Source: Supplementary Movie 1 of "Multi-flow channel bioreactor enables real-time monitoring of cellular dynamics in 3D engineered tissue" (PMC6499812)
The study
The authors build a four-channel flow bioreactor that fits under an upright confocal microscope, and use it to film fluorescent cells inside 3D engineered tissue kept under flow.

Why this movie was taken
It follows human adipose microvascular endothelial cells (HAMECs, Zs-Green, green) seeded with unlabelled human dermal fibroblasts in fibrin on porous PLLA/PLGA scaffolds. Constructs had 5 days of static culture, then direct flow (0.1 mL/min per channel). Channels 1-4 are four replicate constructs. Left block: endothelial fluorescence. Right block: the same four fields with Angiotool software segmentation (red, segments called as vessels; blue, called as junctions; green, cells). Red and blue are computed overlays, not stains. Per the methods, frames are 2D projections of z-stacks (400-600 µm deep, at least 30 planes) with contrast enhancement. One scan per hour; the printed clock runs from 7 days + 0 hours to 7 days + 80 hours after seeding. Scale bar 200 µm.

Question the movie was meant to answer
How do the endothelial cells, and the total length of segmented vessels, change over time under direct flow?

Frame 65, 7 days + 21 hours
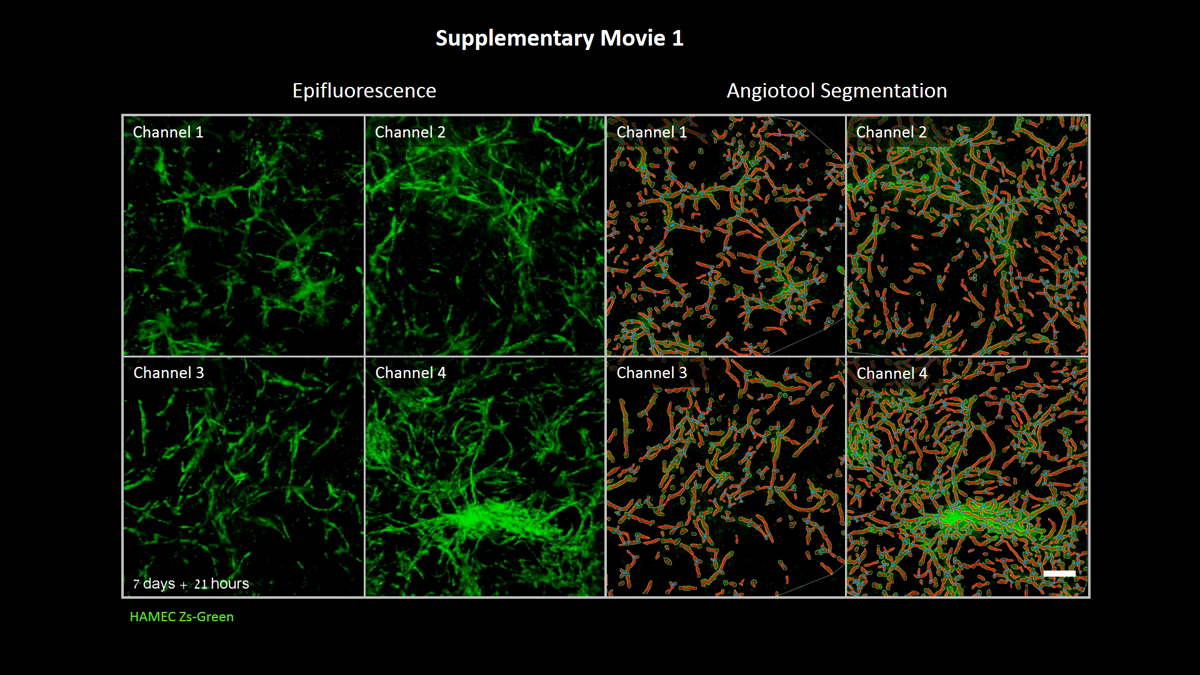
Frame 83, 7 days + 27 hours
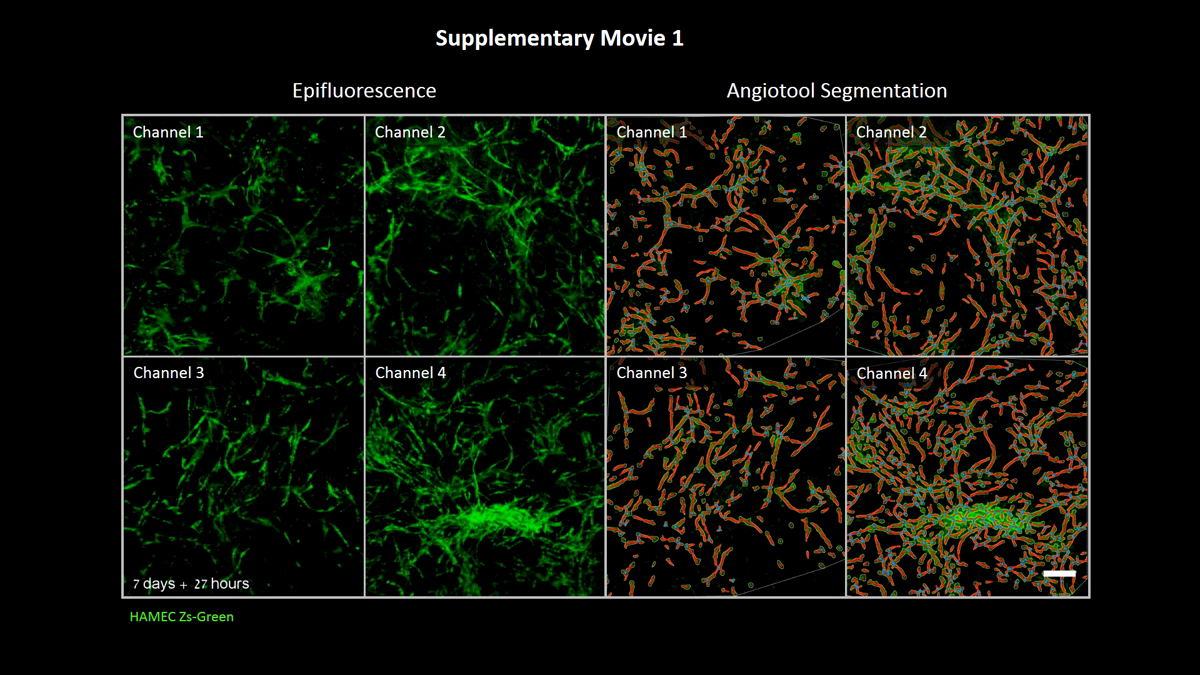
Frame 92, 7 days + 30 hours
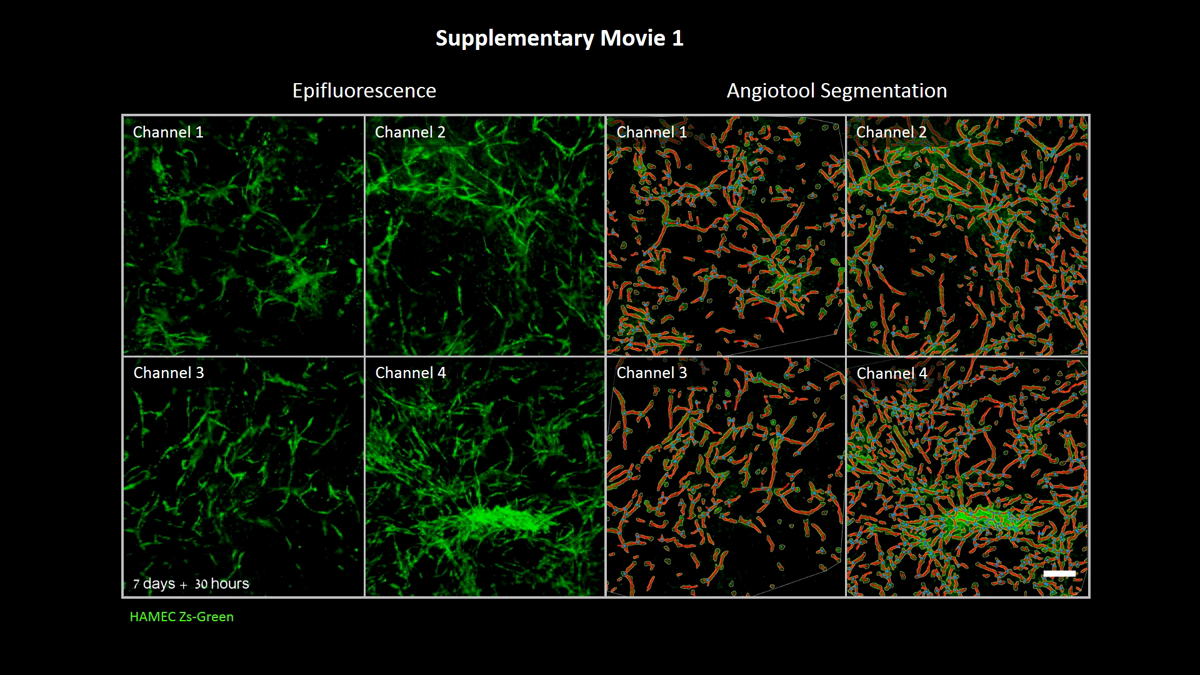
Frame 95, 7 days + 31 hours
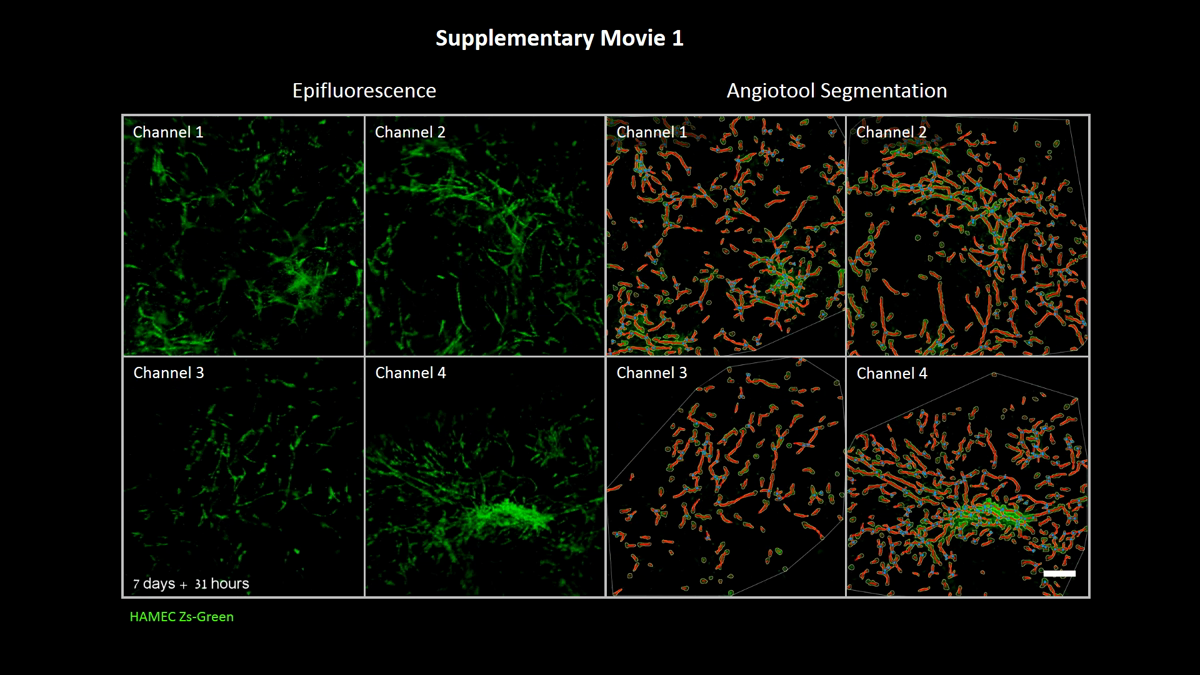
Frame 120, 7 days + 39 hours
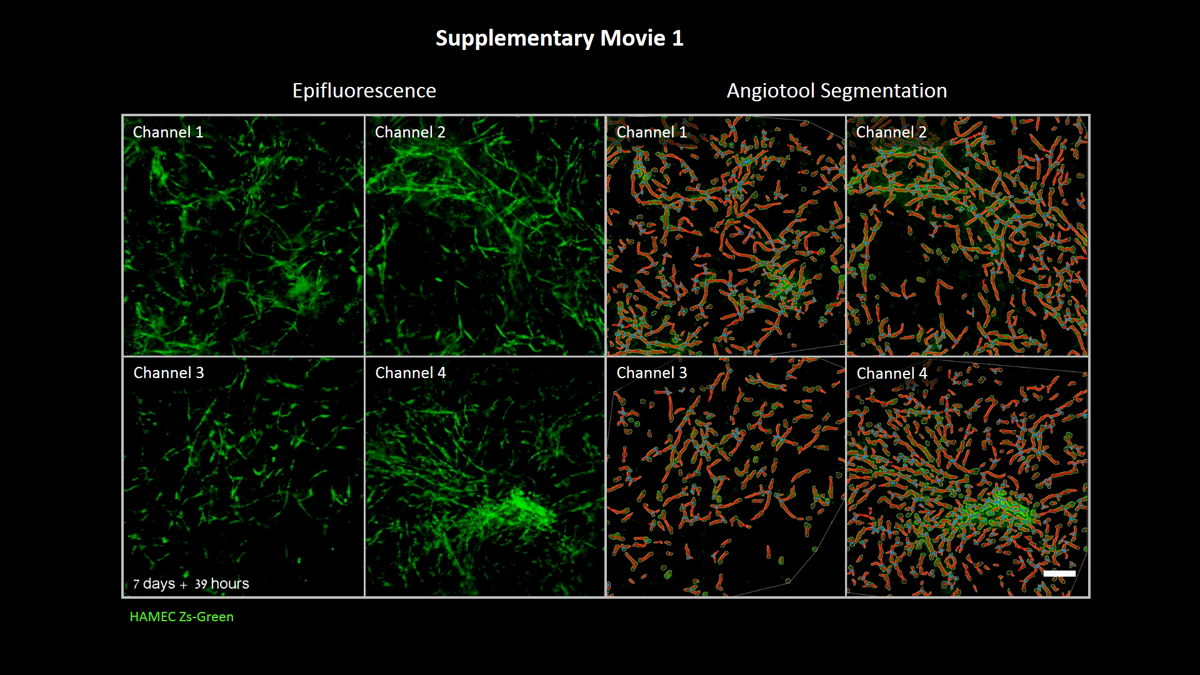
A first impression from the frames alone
A dense endothelial cluster crosses the tissue like a comet, leaving aligned cells behind it. Seen: the mass first recedes at its left end (about 21-27 h), then gathers into a bright node. The node advances steadily to the right edge (about 40-75 h, roughly 13-16 µm per hour by the notes), while the cells behind it line up toward it and move much less. Known: endothelial cells in fibrin can migrate collectively and contractile cells can realign matrix. Inference: the cluster may migrate as a group and shed or recruit a trail of aligned cells, or it may be a local contraction centre that reels itself along tensioned fibrin. Sustained directed travel of a whole cluster is not ordinary sprouting or network maturation.

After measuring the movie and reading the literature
Dense endothelial knot travels through one tissue
In one of seven engineered tissues filmed, a dense knot of blood-vessel cells moved steadily across about a third of the view, faster than its neighbours, with strands of cells behind it converging near it; what pulls or drives it was not tested.

The cause could not be tested: matrix, beads and fibroblasts are invisible, and no inhibitor or cutting experiment exists. What follows is one event in one of seven constructs.

In channel 4 a dense endothelial node emerges from the right half of a larger mass and travels right at 2.19 px/h over 36-70 h of Movie 1's clock. That is about 14 µm/h by Movie 1's scale bar or about 21 µm/h by Movie 2's, which disagree for the same field. It is not stage drift, because tissue well above and below hardly moves.

Two parts of the first reading need correcting. Movie 1 skips about nine scans between '30' and '31' hours, with a brightness fall, so the sudden 'gathering' is partly an edit and later times run about 10 h early. Methods mention z-stack resets after medium changes, a likely but unproven reason for the brightness change. And the fan of aligned cells already converges at 33 h, so the node did not leave it behind.

Tracks checked forward and backward recover the node's speed. In its row, cells behind move at 0.08-0.26 of it; cells ahead at 0.77 close by, falling to 0.13 beyond 55 px. This suggests shortening ahead and stretching behind. The bins nearest the node are small, and overlapping. Against this, streaks ahead look almost parallel to the node by eye, and a kymograph slope estimate gave equal speeds, although it failed to recover the node's known speed.

The fan's convergence point advances with the node, but the analysed area grew with the node, and a fixed point fits as well until about 45 h. That the fan follows the node is suggestive only.

I favour a knot hauled along a tensioned band (about 50%), over leader-driven collective migration (about 30%), whose speed would match the paper's tip cells at 17-20 µm/h. Channel 3 contains a fainter object as fast, so the speed itself is ordinary. With one event, nothing can be said about flow.

The source figures for this experiment, Figs 1-4, and the text read do not report it. The nearest opened paper, from the same group, describes clusters forming and thinning; another shows endothelial forces through fibres guiding neighbours. What remains new is the long directed travel of one dense cluster: a modest new case of known cluster and traction behaviour.

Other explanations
1. Collective migration of the cluster, led by front cells (about 30%). For: about 4-10 times faster than cells behind in its row (1/0.26 to 1/0.1); speed of 14-21 µm/h is like the paper's tip cells (about 17-20 µm/h). Against: cells 10-30 px ahead move with it at about 0.5-0.8 of its speed; but these may be leader cells themselves, so this is not decisive.
2. Passive transport at one common speed, or pull toward a distant off-field centre (about 12%). For: the row all shifts right; kymograph streaks ahead look near-parallel and the untrusted slope estimate is equal. Against: both template trackers show lower speeds ahead.
3. Different cells coming into focus or brightness in turn (about 6%). For: 2D projection, contrast rescaling, no single-cell identity. Against: one compact peak moves continuously after the cut; adjacent-frame correlation is mostly 0.92-0.97, minimum 0.83 after 33 h.
4. Drift or splice (about 2% for the travel itself). The splice does explain part of the change at 31 h.
Shedding of an aligned trail: not supported as the origin of the fan, because the fan is present at 33 h.

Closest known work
Nearest opened: PMC4673462 (passages), same group's EC/fibroblast scaffolds. ECs migrate into clusters, which sprout and diminish, leaving junctions. Same: dense clusters in a similar construct. Left as new: one cluster's long directed travel and the graded motion around it, not described in the passages read.
PMC10797481 (passages opened): ECs deform fibrous matrix and neighbours extend and migrate toward each other. Same: force-guided directed movement and clusters. Different: synthetic fibres, 12 h, beads measured, which are lacking here.
Only abstract openings seen: PMC10760762 (leader cells and clusters on aligned collagen), PMC11244807 (model of aligned dense bands between contractile clusters), PMC4776176 (endothelial leader cells lead migrating clusters), PMC2939056 (quail vasculogenesis movies; a possible precedent, not checked).

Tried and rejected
- Window PIV recovered a synthetic uniform shift (12.05 of 12.5 µm/h) but underestimated the small node.
- First tracker, which required whole 10 h tracks, found only 0-3 tracks near the node; ahead zone 0.36-0.53 of node speed, same direction of result.
- Least-squares kymograph slopes failed the positive check and went against the declining-speed reading: node 0.94, ahead 0.95 and 0.88 px/h.
- First match to Movie 2 failed from a magnification difference; fixed in checks.
- Large-template tracker on all 7 constructs recovered the node in ch4 (2.0-2.25 px/scan). Ch3 gave 2.42 px/scan for a fainter object (2.8 against 4.7-5.3 times mean), so the speed is not unique; what is unusual is a dense body moving at that speed.
- Not run: an unbiased fan test with a fixed analysis area, because the tool budget is spent.

